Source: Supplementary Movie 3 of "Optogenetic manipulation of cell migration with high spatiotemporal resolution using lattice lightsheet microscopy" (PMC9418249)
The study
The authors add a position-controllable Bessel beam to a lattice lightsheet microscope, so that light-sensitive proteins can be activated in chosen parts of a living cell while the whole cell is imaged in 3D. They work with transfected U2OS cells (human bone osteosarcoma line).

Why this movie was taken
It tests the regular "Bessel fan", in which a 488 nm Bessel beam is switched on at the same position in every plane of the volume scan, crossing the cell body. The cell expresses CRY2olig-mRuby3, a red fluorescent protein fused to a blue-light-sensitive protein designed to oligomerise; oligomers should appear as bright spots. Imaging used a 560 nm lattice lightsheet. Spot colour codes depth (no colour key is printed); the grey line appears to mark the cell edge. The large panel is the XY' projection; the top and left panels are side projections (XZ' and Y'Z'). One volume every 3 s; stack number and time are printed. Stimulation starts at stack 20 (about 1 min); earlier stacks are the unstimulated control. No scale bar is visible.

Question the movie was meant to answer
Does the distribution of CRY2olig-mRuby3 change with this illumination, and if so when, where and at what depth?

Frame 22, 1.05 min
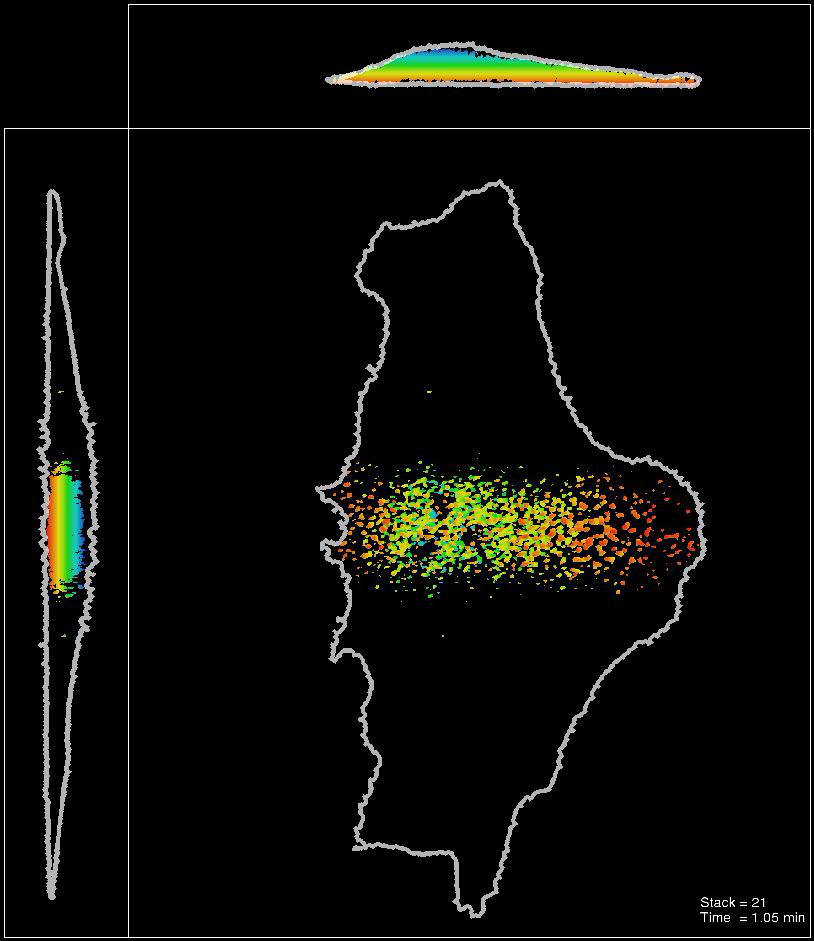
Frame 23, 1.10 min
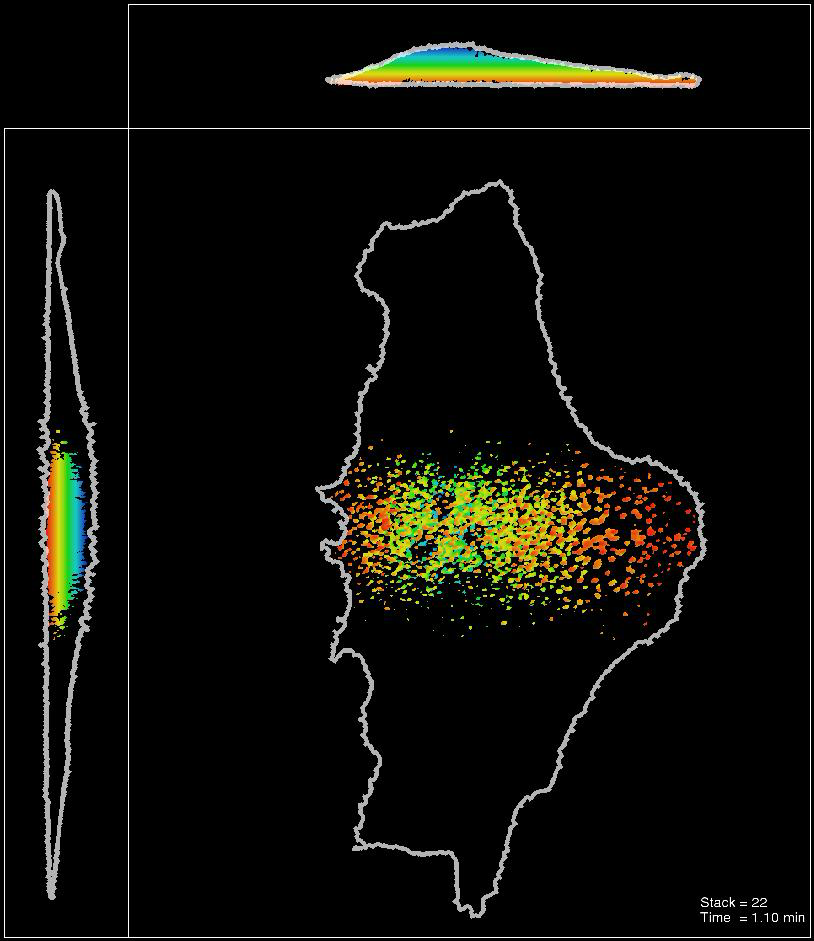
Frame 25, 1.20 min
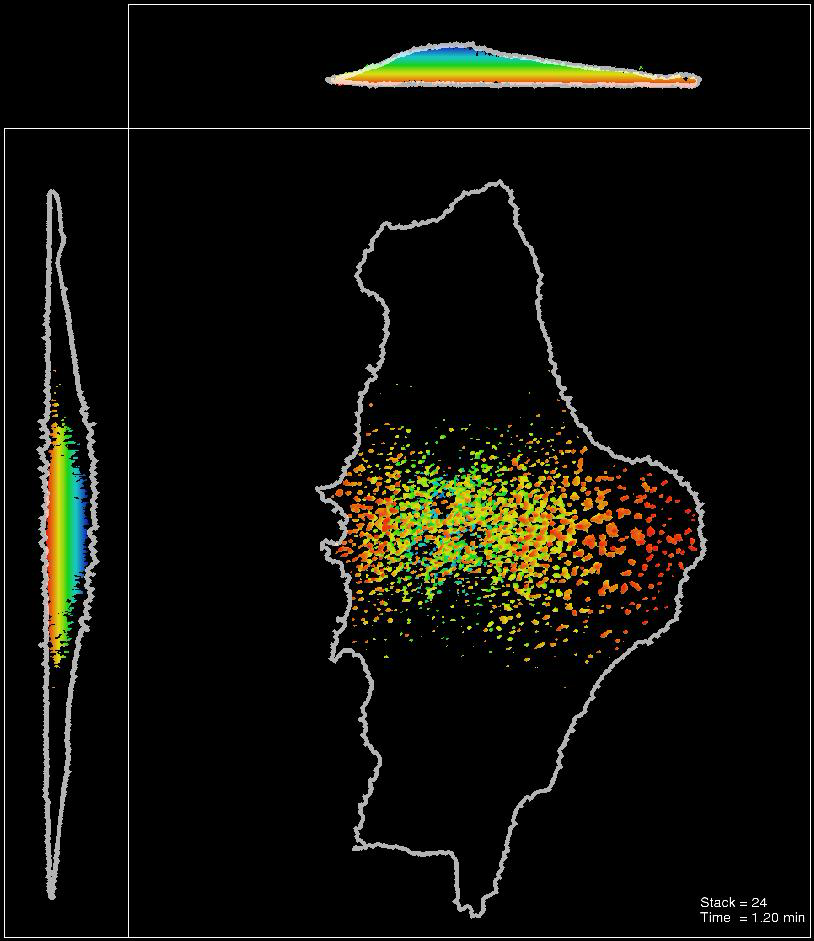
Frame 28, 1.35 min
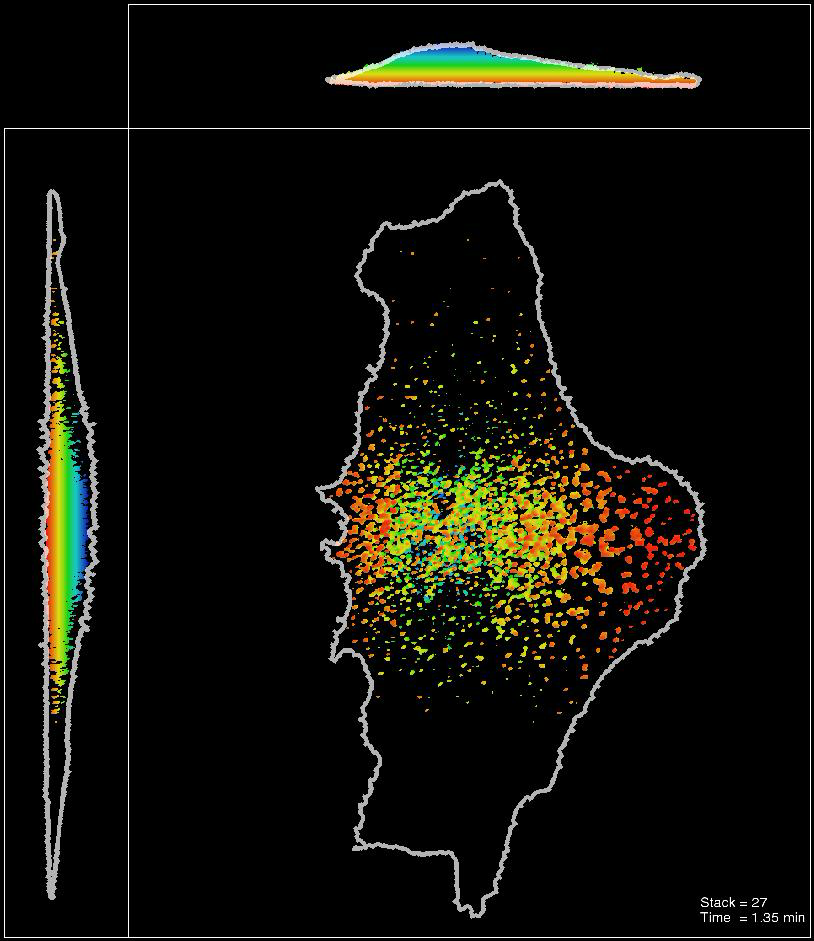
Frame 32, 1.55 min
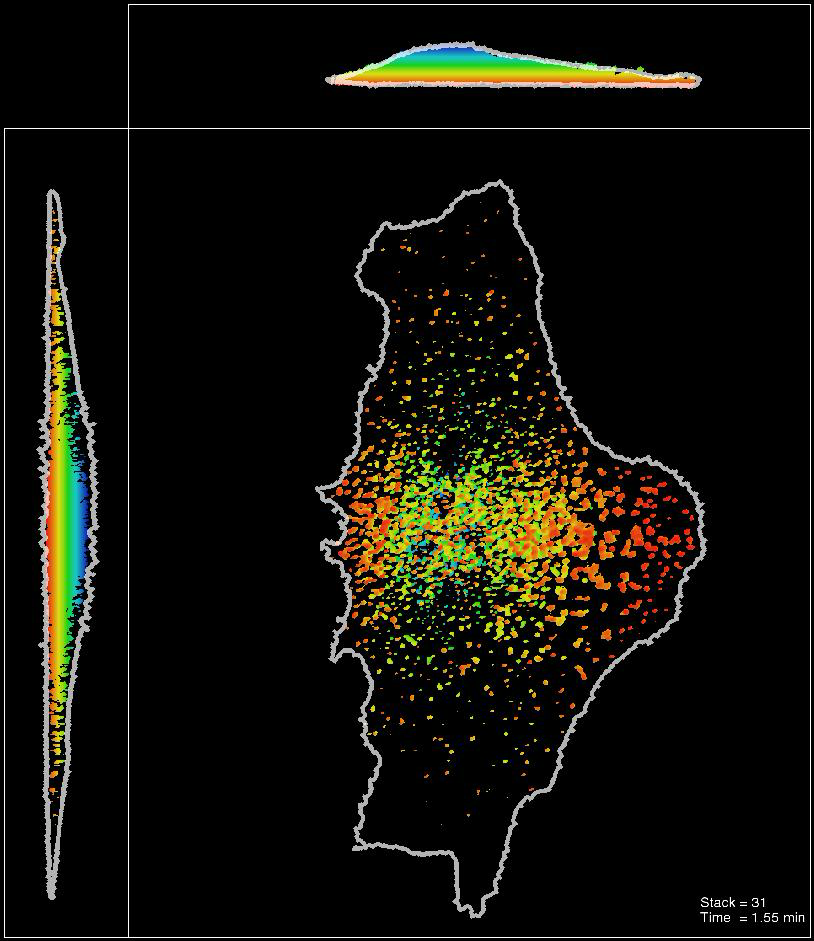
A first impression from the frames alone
Clusters appear across the first arm almost at once, with an accelerating front, while the dispersed pool there is falling. Seen: at frames 25-26 the zone still has fairly compact flanks. By frame 28 tiny scattered spots already reach far up the first arm, and by frames 30-31 most of its length is populated. The second arm fills more gradually, later and from the beam side. Known: a front set by simple diffusion from a fixed source should slow with time, not speed up. The earlier notes, from the intensity recording, say total dispersed protein in both arms had already dropped by about half. Inference: nucleation is probably set by the activated fraction crossing a threshold over a wide area, not by total concentration or arriving clusters. Activated molecules could spread ahead unseen, or weak scattered 488 nm light could activate the whole arm slowly. The second option would mean the Bessel fan is less spatially confined than the band suggests.

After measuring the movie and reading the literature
Fast cluster spread in one arm, mostly explained
After blue light hits the middle of a cell, protein clumps spread along one arm at growing speed (one arm of one cell) while loose protein there drains away; the paper already plots most of this, and its cause, diffusion with or without a little stray light, remains untested.

The observation holds for one arm of one cell. In the thresholded movie the outermost cluster of the first arm moves about 3 um per volume until 15 s, then 7-9 um until 21 s; the second arm is steadier. Movie 1's 1 nW panel, apparently the same cell in plain intensity, agrees: 0.87 um/s inside 20 um and 2.28 beyond, against 0.78 and 0.98 in the second arm. A clear speed-up is present in 1 of 6 arms at 1-4 nW, and the 0.5 nW upper arm slows. One far bin is out of order, so the outer front is coarse.

The dispersed pool falls first in 3 of 3 cells at 1-4 nW. In this cell it is about half at far onset, though raw counts in Fig S5 dip less, so the exact fraction depends on display and camera offset. It is not a contrast change. In 2 of 2 cells whose output I could read, the band gains while the outer arms stay low even when full of clusters. The lit band thus acts as a sink for protein from the rest of the cell. That much is seen.

The mechanism is untested. The reader's idea that nucleation follows an activated fraction, and not total concentration, fits the data. In my model, 3 of 3 beam-only fits slow along the first arm and 3 of 3 with an added uniform dose of 0.4-0.6% of peak speed up. Against leaning on this: the improvement is small in one version, D runs to its limit, the speed-up is under-predicted, and a dose-only model fits the curves best of all although it fails the transfer test. The direct check found no stray 488 nm signal above camera leak, but could only exclude roughly 10-15% of peak. Part of the arm difference is ordinary: the first arm was brighter beforehand.

The paper already holds most of it. Fig S5 plots clusters along what looks like this arm: the far two dip, then rise together at about 18-21 s. The text blames diffusion and side lobes, and a reviewer called the activation 'almost global'. The speed-up, arm difference and transfer are not described in what I read. The source is the only paper I opened; four searches gave nothing closer. A pulse followed by dark, and a beam parked outside the cell, would separate diffusion from stray dose.

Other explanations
1. Beam-only activation plus diffusion (paper's main account), about 35%. For: transport seen, onset rises with distance, and 4 of 6 arms at 1-4 nW show no clear speed-up. Against: 3 of 3 fits slow where this arm speeds up. Nonlinear growth or recruitment outside my model could rescue it. 
2. Distributed 488 nm dose alone, no transport, about 5%. For: the best numerical fit of all (cost 68 against 111 for the next); onset at 19.5 um in the upper arm falls with power (48.8, 13.1, 8.5, 3.6 s at 0.5, 1, 2, 4 nW), but one cell per power. Against: an earlier version of it fitted badly (10 s RMS), and arm signal should return as clusters form; it does not. 
3. Stray light measured directly: 488/561 ratio in Movie 11 arms mostly 0.14-0.20, within the no-beam leak range of Movie 12 (about 0.17-0.25), against 0.35 at the beam. None detected; this came out neutral-to-against a stray dose, but only excludes roughly above 10-15% of peak, with unknown display scaling. 
4. Threshold display, under 5% as sole cause: same order in unthresholded Movie 1; it may still sharpen the speed-up. 
5. Bleaching or quenching, about 5%. For: Fig S5 counts fall about 20% in the minute before stimulation. Against: curves flatten before time 0, then fall anew, and the band gains. 
6. Clusters drifting out: up to 34 um within 21 s as small new spots; very unlikely, though single clusters were not tracked.

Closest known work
PMC9418249 (source), the only paper opened: same cell, distance delay, dip then rise, diffusion and side lobes named. Left as new: one accelerating arm, the arm difference, and the measured transfer into the band. 
Seen only as abstract openings, not opened: PMC5601944 (CRY2 homo-oligomerization), PMC4589684 (CRY2-Akt model), PMC7735757 (Magnets for confinement). By their openings none describes a spreading cluster front, but that is not a full check. 
Four searches gave nothing closer. Diffusive capture in light-made condensates is from memory only, a lead.

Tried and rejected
Coverage fronts in Movie 3 jump with single spots, so furthest spot and Movie 1 onsets were used. First models without arm brightness gave near-symmetric arms, and the beam-only and combined fits there ran to D = 60. The dose-only model fits best but fails the total-signal test. Rescaling, plane timing and bleaching rejected as sole causes. Stray-light test inconclusive. Output for 4 nW in checks, and part of 0.5 nW in a check, was cut off. Reading a second paper was not possible within the call limit.

